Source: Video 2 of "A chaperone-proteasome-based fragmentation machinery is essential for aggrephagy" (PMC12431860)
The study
The authors use human U2OS cells carrying an inducible reporter, dualPIM, made of FKBP domains that multimerise when rapalog2 is added, so that aggregates form on demand. They ask how cells process such aggregates and which factors are needed.

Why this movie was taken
It belongs to a washout experiment. Aggregates were induced with rapalog2 for 6 h in the presence of the reversible proteasome inhibitor bortezomib (BTZ, 100 nM), which makes large dualPIM aggregates accumulate. BTZ was then washed away and the cells were imaged live (IncuCyte S3, 20x lens). The film follows an aggregate in one dualPIM cell; no other drug is mentioned for this film. The reporter is tagged with both mCherry (red) and GFP (green), so signal with both looks yellow; GFP is quenched in acidic compartments such as lysosomes, leaving mCherry only. Single panel. The printed clock (h:min) runs from 00:00 to 23:30, about 30 min per frame. No scale is given in the frames shown.

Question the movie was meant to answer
What happens to the size, shape, number and colour of the aggregate signal over time after BTZ is removed?

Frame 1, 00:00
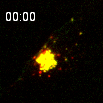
This U2OS cell has been made to build its own protein clump: rapalog2 cross-links the FKBP domains of dualPIM into multimers, which coalesce into aggregates. Cells normally deal with such material by refolding it, degrading extracted chains in proteasomes, or enclosing pieces in autophagosomes that fuse with lysosomes. An autophagosome's size limits what it can engulf, so a large aggregate probably has to be broken up first. Bortezomib blocked the proteasome while the aggregates formed; its washout now tests whether restored proteasome activity lets the cell dismantle and clear them.

At the start, the cell holds most of its dualPIM in one compact, lobed aggregate, with mCherry and GFP both bright, so the bulk is in a non-acidic environment, presumably cytosol. Its knobbly outline suggests smaller aggregates that clustered, perhaps as an aggresome near the nucleus, though neither nucleus nor microtubules are labelled. Small puncta with both tags lie farther out and may be unincorporated aggregates or fragments. Several mCherry-dominant puncta hug the aggregate's edge, consistent with dualPIM already inside lysosomes, so some autophagic delivery probably preceded the first frame. The core is saturated, so early loss of material could go unseen until the aggregate shrinks or splits.

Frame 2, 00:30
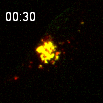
The aggregate is loosening into its component lobes: clefts now cut through what was a nearly solid mass, and a few small lumps on one flank are almost detached. This supports the earlier idea of a cluster of smaller aggregates, whose contacts would probably give way before the lobes themselves are consumed. Chaperones, perhaps with proteasomes, could be weakening those contacts. Proteolysis itself is probably still mostly blocked: after a 1 h pulse of 100 nM bortezomib, myeloma cells regained only 11–26% of chymotrypsin-like activity in 6 h (PMC3584083). Motor-driven pulling or a turn of the cluster could also open gaps, and a focus change could reveal existing ones.

mCherry dominates in some clefts and in one lump at the edge, which fits lysosomes lodged among the lobes, although overlap in this widefield view cannot show that they are digesting them. The lobes keep both tags, so most dualPIM remains unacidified. The outlying puncta have rearranged too much in 30 min to trace any of them back to the aggregate.

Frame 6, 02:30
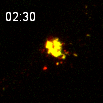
The aggregate has drawn its lobes back together rather than continuing to come apart: most clefts seen at 00:30 have closed, its outline is tighter, and its overall shape has shifted between elongated and rounder on the way. The earlier reading of progressive loosening therefore looks premature. The lobes probably shift and rotate against one another, perhaps pulled by motors or squeezed as the cell moves. The smaller footprint could include some proteasomal loss, but packing, turning and saturation prevent a measure of how much dualPIM has gone.

One central slit persists and stays mCherry-rich, as does a dim patch capping one edge, which fits lysosomes lodged within and beside the cluster. Bright mCherry-dominant puncta also recur close by, so acidified dualPIM is present, but they move too far between frames to show that they came from this aggregate. A small lump carrying both tags protrudes from one flank, a possible piece being shed, though it has not clearly separated. The bulk remains unacidified two hours on, so any clearance is slow so far.

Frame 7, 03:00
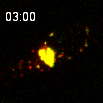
The aggregate still holds together as one body: its two upper lobes remain joined below a narrowed cleft, and it has settled into a smoother wedge. Its bright area has grown by about a sixth since 02:30, which dualPIM loss cannot explain; the cluster has probably flattened, turned or come into better focus. The small lump seen on its flank at 02:30 is no longer distinct; it may have been reabsorbed or released, and the mobile puncta nearby do not settle which. Shedding is therefore still unproven.

The dim mCherry patch still caps the cleft, so it appears to travel with the aggregate, as a docked lysosome cluster might. The slit itself has lost most of its mCherry excess, weakening the earlier idea of lysosomes lodged deep inside. More mCherry-dominant puncta now lie around the aggregate, chiefly on one side, and beads of mCherry touch the opposite edge. This could mean more dualPIM is reaching lysosomes, but dual-tagged puncta became more numerous at the same time, which favours a change of focus or existing bodies moving in. The bulk keeps both tags, so it remains outside acidic compartments.

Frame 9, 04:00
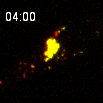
The aggregate is rearranging at its surface, and small lobes are loosening there while the core stays intact. At 03:30 a lump carrying both tags sat almost free on one flank and another bulged from the narrow end. By 04:00 one lump hangs from that end by a thin neck, and the wedge has become knobbly again. This fits piecemeal loosening, perhaps by chaperones and recovering proteasomes, but earlier lobes have come and gone, and neither release nor a clear loss of bulk is shown.

The mCherry patch capping the cleft brightened, then became a compact body separated from the aggregate by a narrow gap, so my picture of it as stably docked needs revising. It is probably a lysosome or autolysosome cluster that condensed and moved off, with a small dual-tagged punctum still beside it. Its brightening could mean added dualPIM, but compaction or focus could produce it too, and its cargo cannot be traced to this aggregate.

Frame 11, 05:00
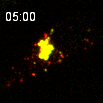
The aggregate is exchanging or refolding small lobes at its surface without visibly losing its core. The lump that hung by a thin neck at 04:00 lay against the narrow end at 04:30 and had merged into a broad, two-lobed end by 05:00, so it was probably drawn back in rather than shed. Meanwhile the opposite end has opened into distinct arms with a small mCherry-tinged notch. Five hours in, remodelling is clear but net clearance is not.

The compact mCherry body has changed shape but again sits close to the aggregate as both shift position, so my view that it moved off was premature; a loose tether or shared cell movement could keep them together.

More mCherry-dominant puncta now surround the aggregate and appear farther out. This fits growing lysosomal delivery of dualPIM, although gathering lysosomes or focus could contribute. Some puncta show mCherry and GFP side by side, perhaps cargo touching a lysosome, or merely movement between channel exposures.

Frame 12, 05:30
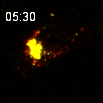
The aggregate has refolded again: the arms that opened at 05:00 have drawn together into a narrower, two-lobed body. Its mCherry-tinged notch may persist as the cleft between the upper lobes. A slightly smaller footprint is within the range seen before, so this is still remodelling, not proven clearance. The aggregate changed position, but the puncta around it shifted by nearly the same amount in the same direction, so the cell or the field moved and the aggregate kept its place within it.

The mCherry body shared that shift, which therefore gives no evidence for a tether, and it has stretched into a streak with a dual-tagged punctum at its far end. It may be a tubulating lysosome or several lysosomes lined up on a microtubule.

Other mCherry-dominant puncta now form a loose trail on one flank, while those far out on the opposite side have mostly gone or dimmed. The wider spread I read as growing delivery at 05:00 was therefore not sustained; transport, cell movement or focus could explain it. A few GFP-rich puncta near the aggregate are probably small unacidified pieces, but their origin is unseen.

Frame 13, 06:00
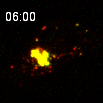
The aggregate is opening again along its old cleft: the two upper lobes have spread into a V, and a small lobe now bulges at the opposite end, all still joined to one core. Recurrence in about the same place suggests a weak contact between clustered aggregates that motors, cell movement or a turn of the cluster can pull open. With no clear loss of bulk and no lobe released, clearance remains unproven.

An mCherry-rich arc now bridges the mouth of the cleft. Lysosomes gathered there would look like this, and could take up small pieces locally, but the arc may only be the mCherry-tinged edges seen at 05:30, now exposed.

The aggregate shifted mainly together with its surroundings, whereas the likeliest match for the mCherry streak, a compact rod, went the other way and lies farther off. That is independent motion, as expected of a transported lysosome rather than one tethered to the aggregate. The trail of mCherry-dominant puncta on one flank persists, perhaps along a microtubule, and others are again scattered farther out, so their spread fluctuates rather than steadily growing.

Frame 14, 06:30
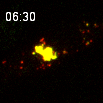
The aggregate is loosening at its edges while the core holds. The small lobe that bulged at 06:00 now stretches outward as a hooked arm with a thin, GFP-rich tip, set off from the core by a notch with some mCherry excess. A pull from motors or cell movement could draw it out, and partial disassembly could soften its base. A compact dual-tagged body also sits just off the opposite lobe, the clearest candidate fragment for some time, but a free punctum arriving there would look the same. The bulk shows no clear loss.

The cleft remains open but has lost most of its mCherry-rich arc, so the arc was not just the exposed edges of the lobes; lysosomes probably gathered there and dispersed. An mCherry-rich rod and punctum now lie just outside. If it is the same rod, it has returned, which fits mobile lysosomes revisiting the aggregate better than a fixed tether.

The flank trail has largely broken up, and mixed puncta are now clustered farther out on that side, so transport is active but increased delivery remains unproven.

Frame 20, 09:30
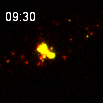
The aggregate has narrowed at a seam between its lobes, the strongest sign of fragmentation so far, although the two halves are still joined. The change came late: the hooked arm was drawn back in and the cluster closed into a compact block until about 08:30. mCherry-tinged gaps then opened inside it at 09:00, and by 09:30 a larger and a smaller lobe share a narrow waist. Chaperones and proteasomes may have weakened this contact, with motors pulling on it. The cluster has also started to lose dualPIM: its bright dual-tagged area and the total GFP both fell by about a quarter over these three hours, about half of the area loss since 09:00. Turning or overlap could explain part of the last step but less easily the fall in both measures.

mCherry-rich bodies and small dual-tagged lumps crowd one side of the waist, as expected if lysosomes meet loosened pieces there, though uptake is not shown. A dual-tagged body has stayed near the opposite flank since about 07:30, so it may be a fragment or a tethered neighbour. Larger mCherry-rich bodies, some touching dual-tagged puncta, gathered on one flank around 07:30–08:00, then dispersed, so lysosomal traffic still fluctuates. Both lobes remain unacidified.

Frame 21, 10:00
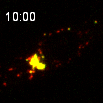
The two halves have not separated: the waist has broadened into a wide junction, so the narrowing at 09:30 was not a step that led directly to fission. The larger lobe is now drawn to points, as local pulling or loosening would produce. One point tapers from about where the small lump sat beside the waist toward a bright dual-tagged punctum, which touches an mCherry-rich body. This is a plausible site where loosened dualPIM meets lysosomes, but neither release nor uptake is shown. A second such pair projects from the adjacent flank. The core keeps both tags but goes on shrinking: its bright area is down by about another seventh in 30 min, and total GFP by about a tenth. Material is therefore probably leaving without a clean split, by degradation or in pieces too small to follow.

The dual-tagged neighbour on the other flank kept its place beside the aggregate, but several distant mCherry-dominant puncta shifted by a similar amount, so cell movement or drift explains this without a tether. Other puncta now line up in an arc away from the aggregate, perhaps along microtubules or around the unlabelled nucleus.

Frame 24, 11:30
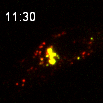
The aggregate is now separating into lobes strung along a thin core, the clearest loosening so far, though they remain joined. It closed into a block at 10:30, stretched into a dumbbell by 11:00, and by 11:30 has a narrow neck above its round end lobe. The bright footprint is smaller across the last two time points, making real loss of bulk more likely, perhaps through proteasomes and chaperones, but a flattened cluster seen edge-on and saturation could still exaggerate it.

Small dual-tagged bodies now flank the core on both sides. One was already pressed into an mCherry-rich rim at 11:00, so it is a good candidate for a piece coming loose beside lysosomes; neither release nor uptake is shown. The tapering point of 10:00 vanished within 30 min, so that contact was brief. mCherry-dominant puncta gather along the same flank, which fits lysosomes collecting there.

Puncta also outline both sides of a signal-poor oval next to the aggregate, probably the nucleus, supporting an aggresome-like position.

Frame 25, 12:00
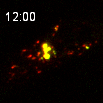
The aggregate has kept its partly separated form for a full 30 min, instead of closing back into a block as it did after earlier openings. The upper lobe, side lobe and round end lobe are recognisable, and the neck has not thinned further. The smaller footprint is also maintained, which favours real loss of bulk over a brief turn of the cluster, though the core is still saturated.

The small dual-tagged body beside the mCherry-rich rim is no longer distinct. It may have rejoined the core, moved away or been acidified; a nearby body, probably the mixed one already there at 11:30, is now more mCherry-dominant, as GFP quenching would produce, but overlap or exchange of puncta could too. The thin mCherry edge that remains is weak evidence for lysosomes, because slight channel displacement could create it.

GFP-rich bodies on both flanks moved with the aggregate, but so did the puncta throughout the cell, so this shared shift says nothing about a tether. mCherry-dominant puncta have fanned outward on one side, so their gathering there was temporary.

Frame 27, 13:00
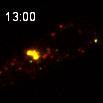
The lobes have folded back together while the aggregate swung round and moved through the cell, so the separated form I thought was holding at 12:00 was again temporary. By 12:30 the neck had thickened, leaving only a short slit, and by 13:00 a broad bent body had replaced the dumbbell. The aggregate is still losing material: total GFP fell by about a quarter in this hour, in both half-hours, and the bright area by about a fifth, so folding alone is a poor explanation. The distant dual-tagged body moved the opposite way, and so did many other puncta, so the cell is probably elongating or shifting its contents, not simply drifting.

At 12:30 mCherry-rich bodies filled the mouth of the slit and sat at one tip, with others strung outward in a row, probably lysosomes on a microtubule. By 13:00 one lump still touches the aggregate and a curved chain lies nearby, perhaps left behind. Contact is repeated, but uptake is unproven.

One GFP-rich body followed the aggregate, now across a gap; faint ones on the other flank stayed behind, arguing against a tether there. These unacidified pieces could be shed fragments, though their release was not seen.

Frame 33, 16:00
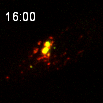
The aggregate has come closest yet to splitting in two. After closing into a compact bean by 14:00, it let out a round lobe by 14:30, and by 15:00 a dark gap separated that lobe from the rest, with an mCherry-rich body at one end of the gap and a small dual-tagged lump at the other. The halves met again at 15:30, but at 16:00 they are two rounded bodies sharing only a narrow contact. They now behave like separate units that can touch, probably held together by local crowding or motor transport. Chaperones and proteasomes may have weakened the seam. The bright area shrank by about a quarter between 13:00 and 14:00, then hardly changed while the lobes parted and met. This phase is therefore mostly separation of what remains, with little loss resolved, although saturation and overlap still limit the comparison.

mCherry-rich bodies formed a row below the aggregate by 15:30 and surround both halves at 16:00, as lysosomes gathering there would. A mixed lump lies among them at one end, a candidate for uptake. The distant dual-tagged body travelled toward the aggregate until 14:30 and then could not be traced, so some small lumps may be arrivals rather than fragments.

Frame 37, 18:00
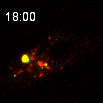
The aggregate finally split, but the split was reversible. By 16:30 its two rounded halves stood clearly apart. They approached by 17:00, touched end to end by 17:30, and now appear as one compact body. Weakening of the seam by chaperones and proteasomes could have allowed the separation, while motors or crowding brought the pieces back. FKBP cross-links may make them sticky, though close apposition in this view could mimic fusion. The single body covers about the same area as the two halves did together, so they probably lie side by side or have merged rather than stacked, and little dualPIM was lost in the process, as far as saturation allows.

A smaller dual-tagged body has been distinct since 16:30, seen first far out, then close to the aggregate, and now against a dense mCherry-rich cluster well away from it. If it is one object, it may be the mixed lump seen at 16:00, although its release was not caught. Lysosomes thus crowd this small piece more than the large body, as expected if size limits engulfment. Its retained GFP shows that it is still largely unacidified.

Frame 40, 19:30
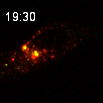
The aggregate has broken up over this interval, and more than half of its remaining bright dual-tagged area has gone. The compact body of 18:00 became a smaller two-lobed mass by 18:30, with a second dual-tagged body beside it. By 19:00 the first had shrunk sharply while the second looked double, so a piece may have changed partner. Two small remnants persist at 19:30. Stacking is now a weak explanation, so real loss from the unacidified pool is likely, by proteasomal degradation, dispersal of fragments or lysosomal delivery. As GFP falls, the mCherry-dominant signal rises by about a third, which proteasomes alone would not produce; delivery of pieces to lysosomes would.

mCherry-rich material wraps both remnants, and many mCherry-dominant puncta gathered around them at 19:00. This fits lysosomes meeting pieces now small enough for autophagosomes, with GFP being quenched at the edges, though engulfment itself is not resolved. A free dual-tagged body near the probable nucleus at 19:00 was untraceable 30 min later. A distant GFP-rich punctum without an mCherry-rich coat persists, so small size alone has not ensured its acidification.

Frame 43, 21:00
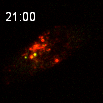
The cell has almost finished a shift that was already well under way: mCherry-dominant bodies held about four fifths of the bright mCherry signal at 19:30 and more than nine tenths from 20:30, so most of the dualPIM still visible is probably in lysosomes. By 20:00 one small dual-tagged body sat on a curved mCherry-rich cluster where the remnants had been, and another lay across the probable nucleus, so the pieces were dispersing. At 20:30 two compact dual-tagged bodies remained, one pressed against an mCherry-rich body; by 21:00 only one bright one is left, beside a mixed body. Proteasomal degradation alone would remove both tags, yet the mCherry-dominant signal rose by about a quarter as GFP fell. That strengthens the case for autophagic delivery of at least part of the aggregate, although gathering lysosomes could contribute.

A rounded body at the cell's edge, slightly mixed at 20:30, is nearly pure mCherry at 21:00. If it is the same body, it is probably an autolysosome completing acidification. The small GFP-rich punctum, now nearer the cluster, stays unacidified, so clearance is advanced but incomplete.

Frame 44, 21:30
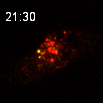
The cell's lysosomal pool of dualPIM is spreading out: the dense mCherry-rich cluster of 21:00 has loosened into many discrete bodies, most with almost no GFP. This fits a crowd of separate lysosomes or autolysosomes better than one remnant with a quenched surface. They probably moved apart along microtubules, although focus could sharpen the gaps.

The mixed body that sat beside the bright dual-tagged remnant is no longer recognisable there. An mCherry-rich crescent now lies next to that remnant, so the mixed body may have finished acidifying, but it could equally have moved to the far side of the cluster, where one body is still mixed.

Two compact bodies, the bright remnant and probably the same small GFP-rich punctum, keep their GFP at the cluster's margin and show no clear shrinkage. Nearby lysosomes have therefore not yet acidified them. The rounded mCherry body, if the same one, remains acidified and now lies nearer the cluster.

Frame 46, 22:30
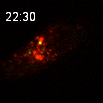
The cell is now mostly moving its lysosomal dualPIM around, with little further change in the unacidified remnants. The mCherry-rich bodies that spread out at 21:30 drew into a dense clump and a curved chain by 22:00, then into two clumps linked by scattered puncta by 22:30. The dispersal was therefore temporary, as expected for lysosomes shuttling on microtubules. They stay beside a signal-poor oval, probably the nucleus. The rounded mCherry body moved well away by 22:00 and could not be traced afterwards; it may have joined a clump.

The bright dual-tagged remnant stood apart at 22:00 but now touches a large mCherry-rich body. Its GFP persists, so this is contact without clear acidification.

The small punctum, if the same one, had mCherry-rich neighbours at 22:00, then appeared dimmer and strongly GFP-rich. Lysosomal quenching would remove GFP first, so focus, loss of cytosolic material or separation from an overlapping lysosome explains this better.

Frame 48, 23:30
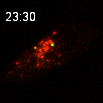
The cell ends the film with most of its visible dualPIM in acidic compartments and two small bodies still unacidified. Its mCherry-rich clumps broke into chunks at 23:00 and drew into one elongated cluster by 23:30, probably lysosomes gathering along microtubules beside the nucleus.

The bright dual-tagged remnant, if the same body, sat beyond the tip of an mCherry-rich streak at 23:00, then lay against the cluster's flank. It keeps its GFP, so repeated contact with lysosomes has not led to acidification. The small GFP-rich punctum brightened again, so its dimming at 22:30 was probably focus rather than loss of material. By 23:30 it carries relatively more mCherry, which could mark early quenching or merely a lysosome overlapping it.

Over the whole film, reversible remodelling with little loss gave way to a steep loss of bulk between 09:00 and 14:00, before any clean split. Separation and rejoining followed with little further loss, then breakup and mCherry dominance from about 18:00. The mCherry-dominant signal rose modestly during the first loss and more than doubled between 16:30 and 20:00. Breakup thus accompanies the largest lysosomal delivery, while the earlier loss could be degradation or pieces too small to follow. Clearance remains incomplete.

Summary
Rapalog2 cross-links dualPIM into aggregates. The cell can degrade extracted chains in proteasomes or enclose pieces in autophagosomes that fuse with lysosomes, where acid quenches GFP but spares mCherry. At 00:00 most dualPIM formed one lobed, unacidified aggregate, with a few mCherry-dominant puncta nearby. Its lobes opened and closed for hours, and from 03:00 to 07:00 its bright area stayed roughly level. Between 09:00 and 14:00 that area fell by about 70% while the aggregate was still essentially one body. A lobe then parted at 14:30–15:00 and met the rest by 15:30; two bodies stood apart at 16:30, met by 17:30 and looked like one at 18:00, with little loss. Between 18:30 and 19:30 it broke into small remnants. mCherry-dominant signal rose modestly from 09:00 to 14:00, more than doubled from 16:30 to 20:00, and held over nine tenths of the bright mCherry from 20:30. By 23:30 two small bodies still kept GFP. Breakup therefore coincided with the largest lysosomal delivery, but most bulk had gone before. Chaperones and proteasomes may have driven both, but neither is visible.

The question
After BTZ removal, the aggregate shrank, changed from knobbly to compact, and fragmented, and its dual-tagged signal was largely replaced by many mCherry-dominant bodies. The movie answers this clearly in qualitative terms for this cell: 09:00–14:00 shows the main shrinkage, 14:30–16:30 reversible separation, 18:30–19:30 breakup, and 18:00–20:30 the colour change. Persistence of GFP-rich bodies to the end argues against simple GFP bleaching. It answers only partly for amounts and routes. Saturation hides early loss, mobile puncta prevent a reliable fragment count, and engulfment is not resolved. Small fragments may also be missed between frames: in the same study's HeLa film, taken every 5 min, a shed piece went from GFP-rich to mCherry-dominant in roughly 25 min, less than one interval here. One cell with no continued-BTZ or autophagy-inhibited control cannot show what caused the breakup or clearance. Bortezomib also dissociates slowly: myeloma cells regained only 11–26% of chymotrypsin-like activity in 6 h (PMC3584083). Fragmentation by DNAJB6–HSP70–HSP110 with the proteasomal 19S particle appears not to need the proteolytic core (PMC13286942), so breakup need not report restored proteolysis.

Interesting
1. Two separated halves rejoined between 16:30 and 18:00, and the rounded product covered about as much area as both together. FKBP contacts may let fragments re-stick, opposing disassembly. Confidence is moderate for rejoining and low for true fusion, since close contact could mimic it. Photobleach or photoconvert one half and follow mixing in confocal stacks, with and without a competitor of rapalog2.

2. Two small bodies kept GFP beside mCherry-rich bodies to the end. Small size and proximity may be insufficient without ubiquitin, a receptor or an LC3-positive membrane; in HeLa cells PIM autophagosomes acidify through several lysosomal contacts (PMC8520732). Confidence is high that unacidified bodies remained and lower that they were the same ones throughout. Track them faster in 3D with LC3, then stain for ubiquitin and p62.

3. mCherry-rich bodies gathered around the remnants at 19:00–19:30 and repeatedly clustered beside the probable nucleus. Retrograde lysosome transport may concentrate digestion there, or newly delivered dualPIM may simply reveal lysosomes already present. Confidence is moderate for clustering and low for its function. Image LAMP1 and a nuclear marker, then perturb dynein or lysosome positioning.

